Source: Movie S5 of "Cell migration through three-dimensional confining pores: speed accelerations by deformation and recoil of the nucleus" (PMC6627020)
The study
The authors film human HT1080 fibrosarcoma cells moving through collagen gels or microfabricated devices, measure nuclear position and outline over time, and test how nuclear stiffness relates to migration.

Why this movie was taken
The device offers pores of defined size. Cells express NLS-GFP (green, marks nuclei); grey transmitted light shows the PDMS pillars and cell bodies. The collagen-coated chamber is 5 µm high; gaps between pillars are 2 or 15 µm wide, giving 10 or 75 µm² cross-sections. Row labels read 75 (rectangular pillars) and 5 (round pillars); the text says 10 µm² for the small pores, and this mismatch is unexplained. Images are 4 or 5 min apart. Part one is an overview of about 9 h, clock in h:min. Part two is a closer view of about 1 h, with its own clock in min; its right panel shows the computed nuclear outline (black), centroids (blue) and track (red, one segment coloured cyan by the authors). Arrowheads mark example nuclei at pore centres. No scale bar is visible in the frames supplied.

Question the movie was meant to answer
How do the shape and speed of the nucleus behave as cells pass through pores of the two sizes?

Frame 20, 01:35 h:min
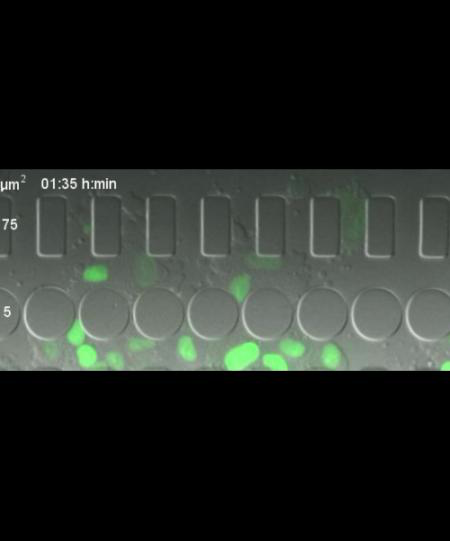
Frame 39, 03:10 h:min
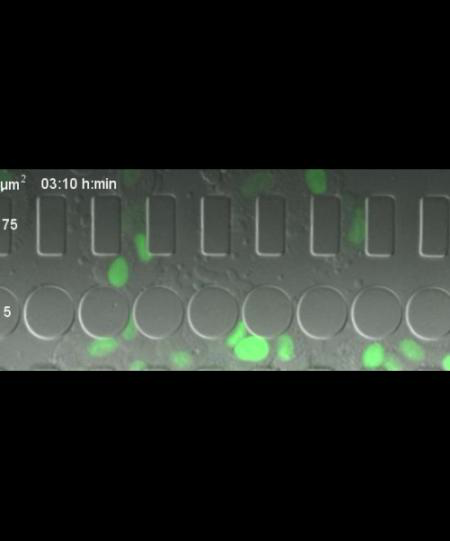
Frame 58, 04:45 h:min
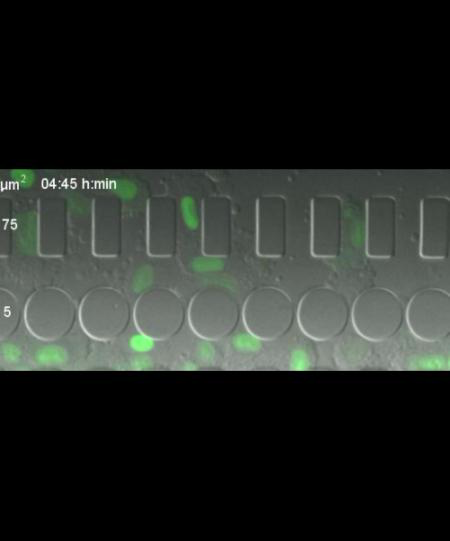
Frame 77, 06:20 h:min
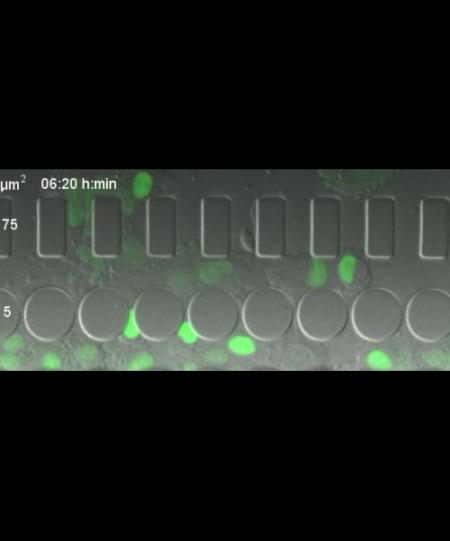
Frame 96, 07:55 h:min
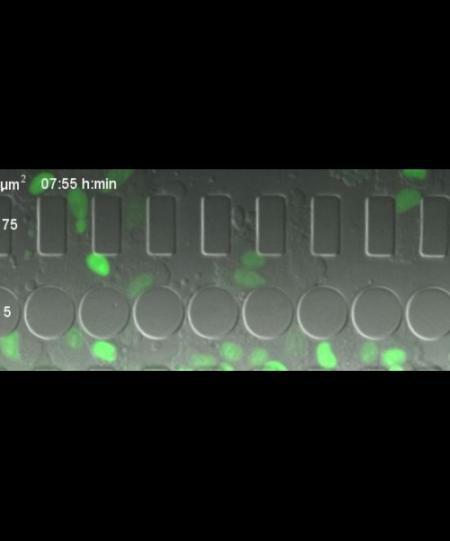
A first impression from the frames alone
One cell loses nuclear NLS-GFP abruptly at near-regular intervals (about 00:35, 02:30, 04:20, 06:10), a sawtooth of slow gathering and sudden loss. After leaking at a small pore, this cell gathers NLS-GFP slowly into one nucleus and loses it between single frames at 02:30, 04:20 and 06:10. With the first spread at about 00:35, the losses are roughly 110-115 min apart. The last three occur in or beyond an open gap with nothing pinching the nucleus. Guess: a relaxation cycle, in which re-import refills and pressurises the nucleus until a poorly repaired weak spot bursts again. Repeated rupture is known; a regular refill-and-burst rhythm set by import would be unusual. Four events in one cell, an uncertain onset for the first and imperfect identity across frames mean the regularity may be chance.

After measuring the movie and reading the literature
A squeezed nucleus keeps bursting, but not rhythmically
One cancer cell that squeezed through a tiny gap repeatedly spilled and slowly recollected its nuclear marker over about five and a half hours, but counting every spill shows uneven timing rather than a regular cycle.

What could not be tested comes first. The movie has no envelope marker, no chromatin reference and no drug, so the cause of each loss, its site, and any role of nuclear import are inferred. The finding is one cell in one movie.

A fibrosarcoma cell enters a narrow pore, and its nuclear-targeted GFP spills into the cell body while the nucleus is wedged (frame 8). At frame 14 it pulls through and the marker spreads over the cell. In the wide gap beyond, the marker slowly returns to one nucleus and is lost again. The cell can be followed continuously to frame 74.

The sawtooth is seen. Five of five measured losses (frames 8, 14, 31, 40, 53) exceed every quiet step, and the three after the pore remain the largest under nine measuring choices. Total green is kept at frames 8, 31 and 40 but dips 14-17% at 14 and 53; the illumination control is weak, and one of three neighbours also dimmed at 53. A sixth loss at frame 75 is likely, but the nucleus is at the image edge.

The rhythm is not supported. The 110-115 min spacing depends on starting at the partial leak of frame 8 and omitting frames 14 and 40. All intervals are 30, 85, 45, 65 and 110 min. A refill threshold fits poorly too: frame 40 fires at a lower level, refill speeds differ about twofold, and the nucleus sat refilled and flat for about 50 min before the last loss.

Repeated rupture and repair is the ordinary explanation. A beak on the nucleus precedes two of the four post-pore losses, suggesting but not showing a persistent bleb. The nearest paper opened reports stochastic repetitive ruptures with recovery over tens of minutes and infrequent ruptures in wild-type HT-1080; another reports multiple ruptures in one bleb.

The source paper's device figures (2e,f, 3c, 4h) plot speed and shape, not leakage, and its searched text does not discuss rupture.

What is left is small: three or four further losses after pore exit in one cell. The one other leaking cell quantified refilled without re-bursting for 95 min, which speaks against general post-pore fragility, though the view is short. Denais 2016 could not be read and may already describe this. Deciding would need many post-pore cells with a chromatin reference and a rupture-site marker, with and without reduced contractility.

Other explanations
1. Import-set refill-to-threshold rhythm. For: three selected intervals of 110-115 min; levels before three open-gap losses of 43, 48, 44. Against: all losses give 30-110 min; frame 40 fires at 37; the signal was flat at 41-44 for about 50 min before frame 75; refill slopes differ about twofold. Import inhibition untested. About 0.04.
2. Mechanical timing by traction, turning or spreading. For: frame 53 coincides with upward movement of the nucleus (y 228 to 196, frames 49-53), frame 75 with broad spreading, so 2 of 4 post-pore losses. Against: at frame 31 the centroid barely moves; no force or blebbistatin test. About 0.35, compatible with the best explanation.
3. Mitotic breakdown. Against: no rounding or division, recovery into one nucleus. Below 0.02; frame 75 alone about 0.05.
4. Defocus, illumination or display artefact. For: totals dip at 14 and 53; one neighbour dims at 53; control matches are few. Against: green fills the cytoplasm, lit area rises, no saturation. Below 0.03 for 14, 31, 53; about 0.12 for 40.
5. Identity swap. Against: continuous tracking. Below 0.03.
6. Loss of viability after frame 75. For: green cytoplasm persists to frame 109. Untestable, nucleus outside the crop.

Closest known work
Nearest opened: PMC4962089. Same: NLS sawtooth with repeated rupture and slow recovery in one nucleus, described as stochastic; Lmna-null MEFs average about two per nucleus in 15 h, maximum 15; recovery halftime 54 +/- 44 min; wild-type HT-1080 rupture infrequently (5-10%), reduced by blebbistatin. Differs: no pore passage. Left as new: only one post-pore HT1080 cell with three or four further losses after exit.
PMC13761373 (opened). Same: multiple ruptures in one bleb (2.2 WT, 4.6 with VPA, MEFs); HT1080 blebs last about 13 h. Differs: culture dishes, bleb resolved.
PMC5896979 (opened): HT-1080 NLS-GFP in constriction devices; rupture duration and CHMP7-dependent repair. Passages read do not treat repeated rupture after exit.
PMC13618999 (review, opened): recovery minutes to hours; recurrent same-site rupture frequent without lamin A/C or B1; lamin A/C scars thought to prevent it.
PMC12583611 (opened): rupture in confined migration; no rhythm in passages read.
PMC4833568 (Denais 2016): not in the open collection, so repeated rupture in that device study was not checked, and could remove the remaining novelty.

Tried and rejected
Regular rhythm: fails once all losses are counted. Chance test: three intervals agreeing within 5% has P about 0.0006 (exponential) to 0.002 (gamma, shape 3), which favours regularity only if the events were chosen beforehand; they were not.
Second leaking cell, left wide gap: signal rises 33 to 62 between frames 80 and 96 and is 56 at 99, no burst. This is one counterexample to persistent re-bursting; it was watched for 95 min, shorter than the proposed 110 min, its measuring box changed at frames 88 and 92, neighbours overlap, and its passage through the small pore was not traced. Another cell around frames 44-48 shows diffuse green then a compact nucleus, but was not quantified.
Matched-nucleus control: 236 steps, SD 0.13, 9 drops below -0.25, mostly near crop edge, clock text or box boundaries; not usable as a rupture rate. No denominator of post-pore cells was obtained. Values after frame 80 in a check include neighbours and are ignored. Tests that cannot be run here: rupture-site markers, H2B reference, import or contractility inhibition, longer view of this cell. Movies S4 and S1 lack an NLS reporter.

